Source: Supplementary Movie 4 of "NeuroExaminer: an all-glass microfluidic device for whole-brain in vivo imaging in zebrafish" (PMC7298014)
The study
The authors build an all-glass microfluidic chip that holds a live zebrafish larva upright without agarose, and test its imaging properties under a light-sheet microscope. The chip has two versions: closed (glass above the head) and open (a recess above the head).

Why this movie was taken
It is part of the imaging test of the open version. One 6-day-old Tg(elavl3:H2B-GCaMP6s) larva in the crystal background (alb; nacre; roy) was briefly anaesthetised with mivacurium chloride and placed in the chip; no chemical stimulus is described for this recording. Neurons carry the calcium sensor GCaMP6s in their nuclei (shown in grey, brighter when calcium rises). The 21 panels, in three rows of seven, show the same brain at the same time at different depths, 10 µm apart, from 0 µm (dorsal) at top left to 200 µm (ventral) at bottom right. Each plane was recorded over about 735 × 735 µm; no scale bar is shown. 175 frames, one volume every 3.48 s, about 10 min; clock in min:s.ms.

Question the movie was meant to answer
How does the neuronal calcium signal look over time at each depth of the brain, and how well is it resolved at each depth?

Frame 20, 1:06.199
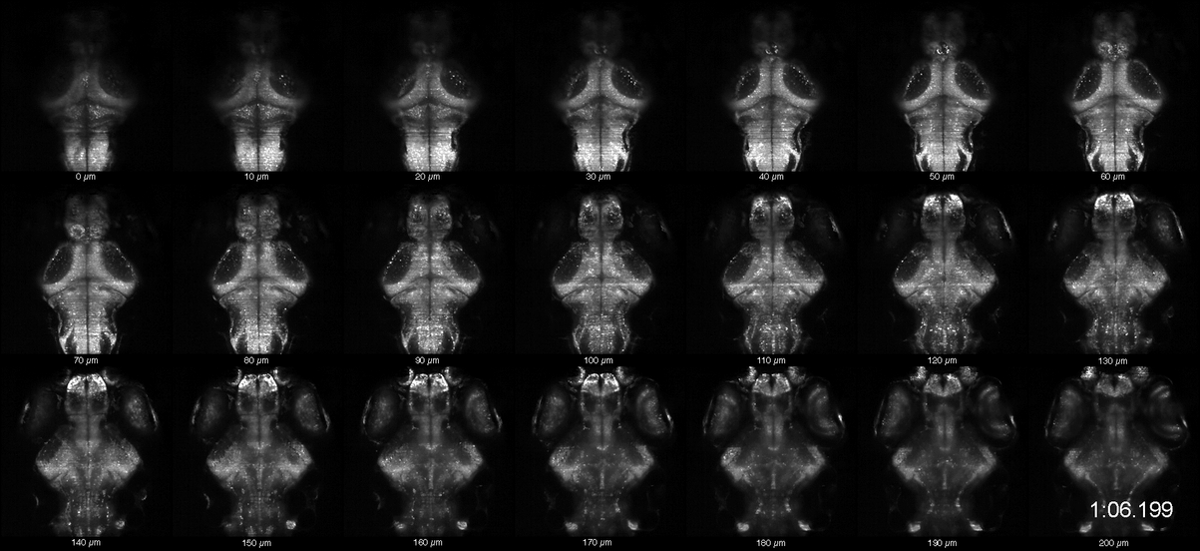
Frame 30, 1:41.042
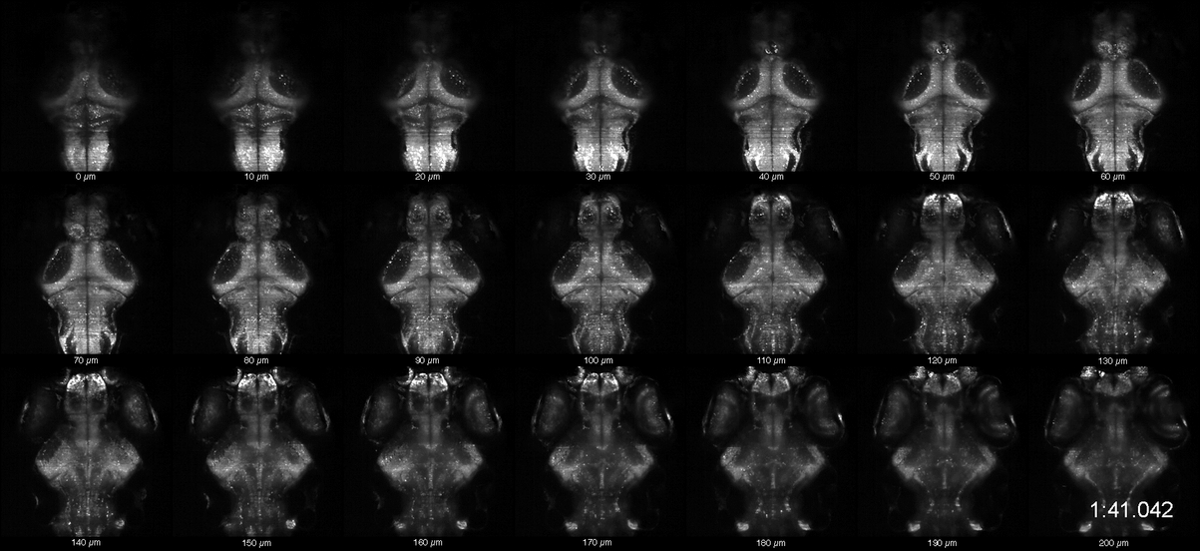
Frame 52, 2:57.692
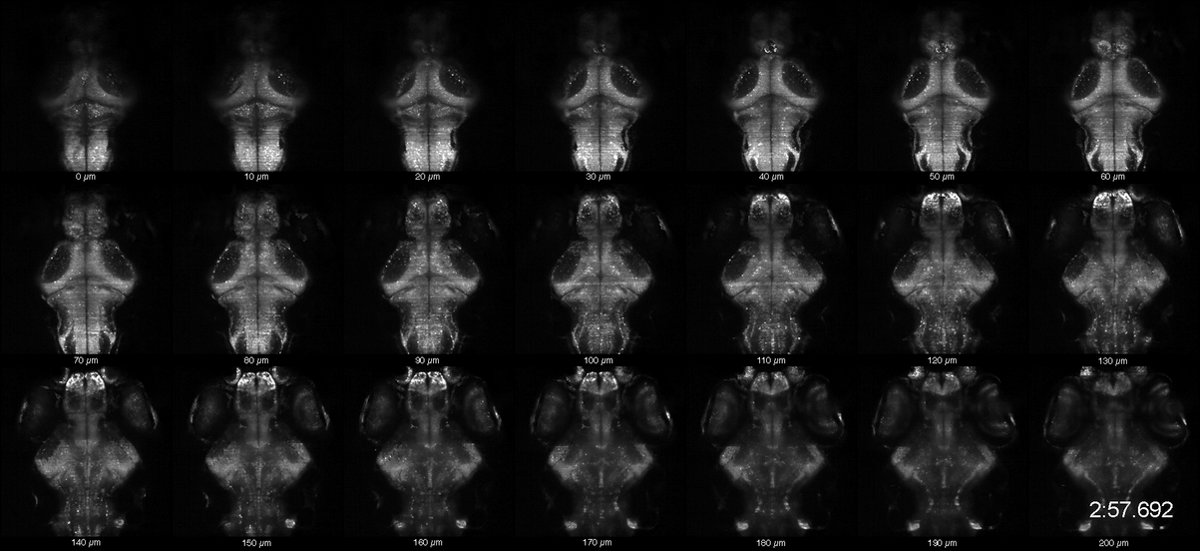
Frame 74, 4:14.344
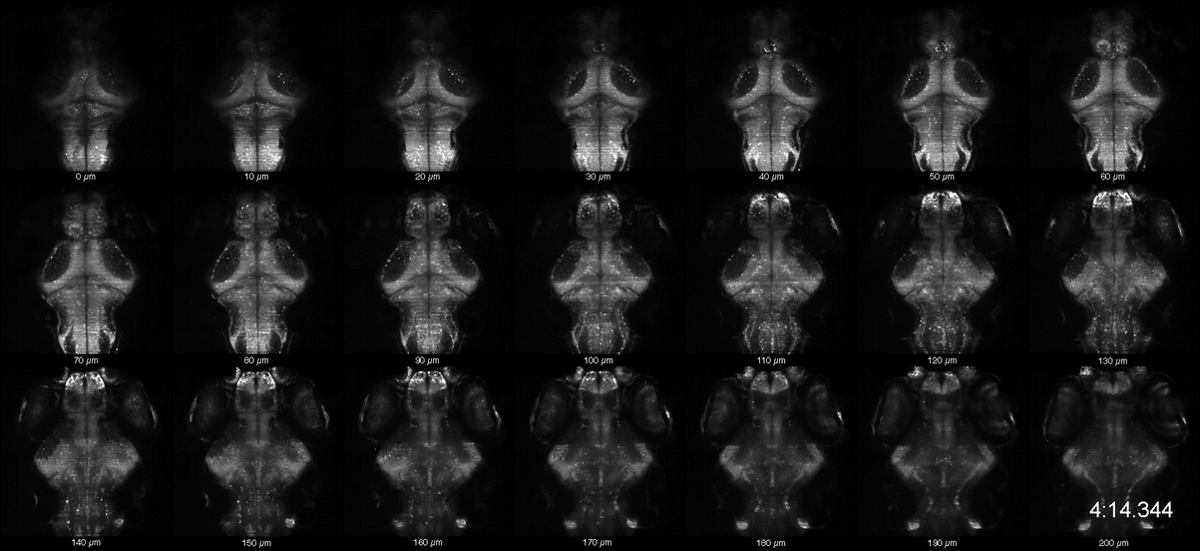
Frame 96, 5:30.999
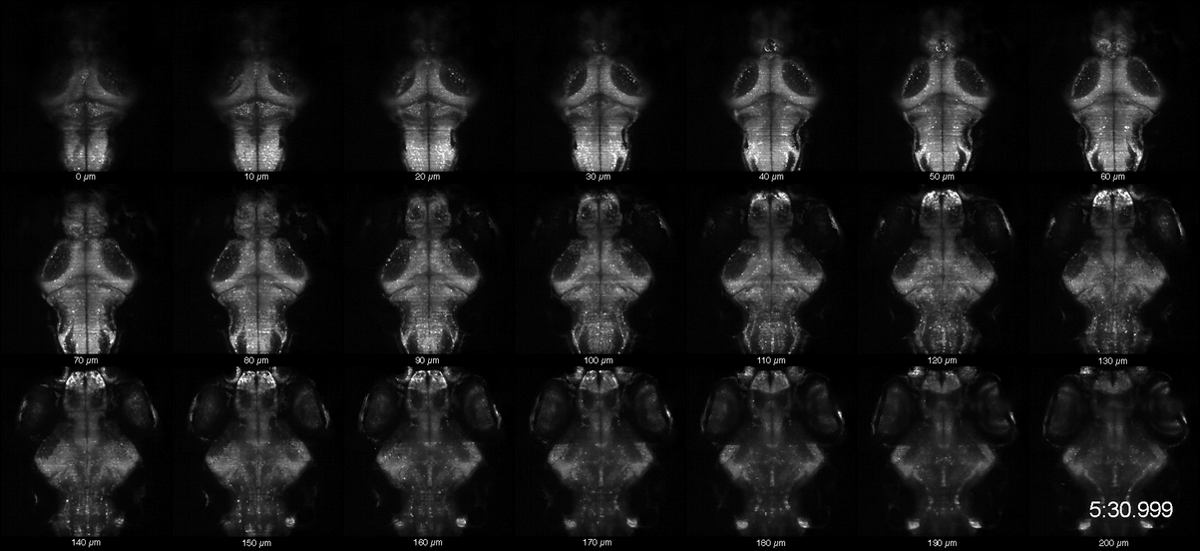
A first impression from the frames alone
The same midbrain-hindbrain network fires early, stays silent for over six minutes, then returns several times stronger. Seen: small bouts peak near 0:35, 0:56 and 1:20 (about 3-7%), no coordinated bout follows until about 7:50, and large bouts then peak near 8:00, 8:42, 9:10 and 9:59 (about 22-48% in the caudal hindbrain). No stimulus is described. The late bouts are spaced less evenly and further apart than the early ones, and the last is the largest. Established: medial hindbrain and midbrain groups are linked to swimming and arousal in larvae. Inference: the brain moves between a quiet state and an active state, perhaps through recovery from the blocker or handling, discomfort from the progressive head tilt, accumulating light exposure, or a spontaneous change of state. The low baseline before the late bouts may exaggerate their percentage gain.

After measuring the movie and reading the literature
A motor-like brain network pauses, then returns stronger
In one unstimulated fish larva, overlapping groups of midbrain and hindbrain cells flash together early on, make no detectable joint flash for about six and a half minutes, then flash again with larger rises; the one other slow whole-brain recording also starts with flashes and falls silent, but its flashes never come back.

What could not be tested comes first: there is no tail or nerve recording, the sequence is seen in one larva, and its cause is unknown.

The larva sits unstimulated in an open glass chip. Within 80 seconds four synchronous calcium bouts, the first weak, run through the hindbrain and partly the midbrain. The three clear ones, at 0:35, 0:56 and 1:20, raise the caudal hindbrain by 6-7%. From frame 31 to 133 the detrended network trace never exceeds 1.6 counts, against 9-12 in those bouts' caudal hindbrain and 40-72 later. Planting a bout of 10-20% of late size, which brackets the early ones, lit 30-71% of spots against 0-4% without it. A cruder trace does show two small wobbles, at frames 100 and 118. At about 8:00, 8:42, 9:10 and 9:59 four bouts return, raising the caudal hindbrain by 25-52%.

The claim needs narrowing. The rise is larger in counts too (18-32 against 6), but peak brightness is similar, because early bouts ride on a raised, falling baseline. The network is similar: all 12 early-late map pairs correlate at 0.38-0.61, while quiet maps stay near zero. But 34-62% of control spots also responded early, and only 60% of 381 early spots responded late, so identical cells are not shown. Midline midbrain joins bouts 139, 151 and 173 strongly and 159 weakly.

The one other slow whole-brain recording, in the closed chip, begins with bouts in matching places (map correlation 0.80; anatomy alone 0.51, quiet map 0.11), which shrink and stop by about frame 84. Early bouts then silence therefore occur in 2 of 2 slow recordings; a stronger return in 1 of 2. The closed larva instead shows a steady lateral hindbrain rise of unknown meaning. A faster closed-chip recording bouts throughout its five minutes.

The layout resembles published swim-related maps, and larvae are known to alternate between locomotor and quiescent states. I infer a motor network changing state, perhaps first driven by handling or light onset. Recovery from mivacurium is a weak full account: bouts were present at the start, the two largest have little image movement, and the largest movement has no bout. Some late bouts do coincide with movement, so feedback, and discomfort from drift, remain open.

The source paper does not report it; both open-chip time points in Fig. 2 fall in the silence. It is an unreported example of a known kind. Nerve recording with imaging in several larvae, varying light, flow and time since paralysis, would test it.

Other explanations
Not mutually exclusive.
1. Recovery from mivacurium: about 15%. For: late return; image jumps of 0.4-0.7 px at frames 138 and 159-160, while early bouts have at most 0.21 px. Against: bouts present at the start; the two largest, 151 and 173, have only 0.05-0.25 px; the largest jump (1.0 px, frame 112) has no bout; the closed larva loses its bouts. Feedback from returning movement could enlarge late bouts; untested.
2. Discomfort or slip from drift: about 10%. For: forebrain focus drift speeds up after about frame 100. Against: gradual drift, abrupt bouts; timing only.
3. Light onset or handling drives early bouts, then habituation: about 35% for the early phase only. For: both slow recordings start active then stop. Against: Movie 9 keeps bouting; no account of the return.
4. Light dose, low oxygen, poor health: about 15%. For: flow appears not to have been running (inferred from the authors' reply); closed larva's lateral hindbrain climbs from 61 to 133 counts; the open larva's baseline keeps falling. Against: late open bouts are large and decay in 4-5 s; the same place does not climb in the open larva.
5. Lateral medulla suppressing swimming: about 10%. For: closed larva's rise is bilateral in lateral hindbrain. Against: it lasts about 5 min; absent in the open larva. Search for quiet-on spots in the open movie: 0 at the strict threshold, 14 at half of it; it found 72-132 in the closed movie but only 5 of 40 planted spots, so it is insensitive.
6. Bleaching, focus or display making the pattern: under 5%, though they may contribute to the baseline fall (eyes also fall 10% by frames 40-45).

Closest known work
Nearest: PMC13384494 (Qi 2026; passages opened). Same: unstimulated larvae alternate between locomotor and quiescent states during 60 min of whole-brain H2B-GCaMP imaging. Differs: freely swimming, behaviour tracked; raphe activity rises in quiescence, not tested here. Left as new: only the particular sequence early bouts, 6.5 min silence, larger return, in one restrained larva.
PMC4841782 (Dunn 2016; passages opened). Same: spontaneous activity in immobile larvae and swim-tuned midbrain, anterior and caudal hindbrain. Differs: motor nerves recorded; no such silence in the passages read.
PMC12265949 (passages opened): struggles, then tens of seconds of passivity with lateral medulla active; visual-feedback task.
PMC5370279 (passages opened): electric fish, active/inactive states on about 1-1000 s scales; other species.
PMC8966775 (passages opened): embedded larvae swim at unpredictable intervals.
PMC12803470 (abstract only, not opened): hidden-state models of larval swimming and ARTR.

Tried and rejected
Bleaching or focus as source of the bouts: rejected. Low baseline as sole cause of the larger rise: rejected in counts, but peak levels are similar. Movement at every bout: rejected. Exact cell identity: not established (control spots 34-62%; 60% of 381 early spots respond late). Midbrain all-or-none recruitment: not supported at spot level. Lateral-medulla rise shared by both larvae: not seen in the open one. Quiet-on search: uninformative (5 of 40 planted spots). Slower fitted decay after bout 24 (9 s against 4-5 s): not interpreted, baseline falling.

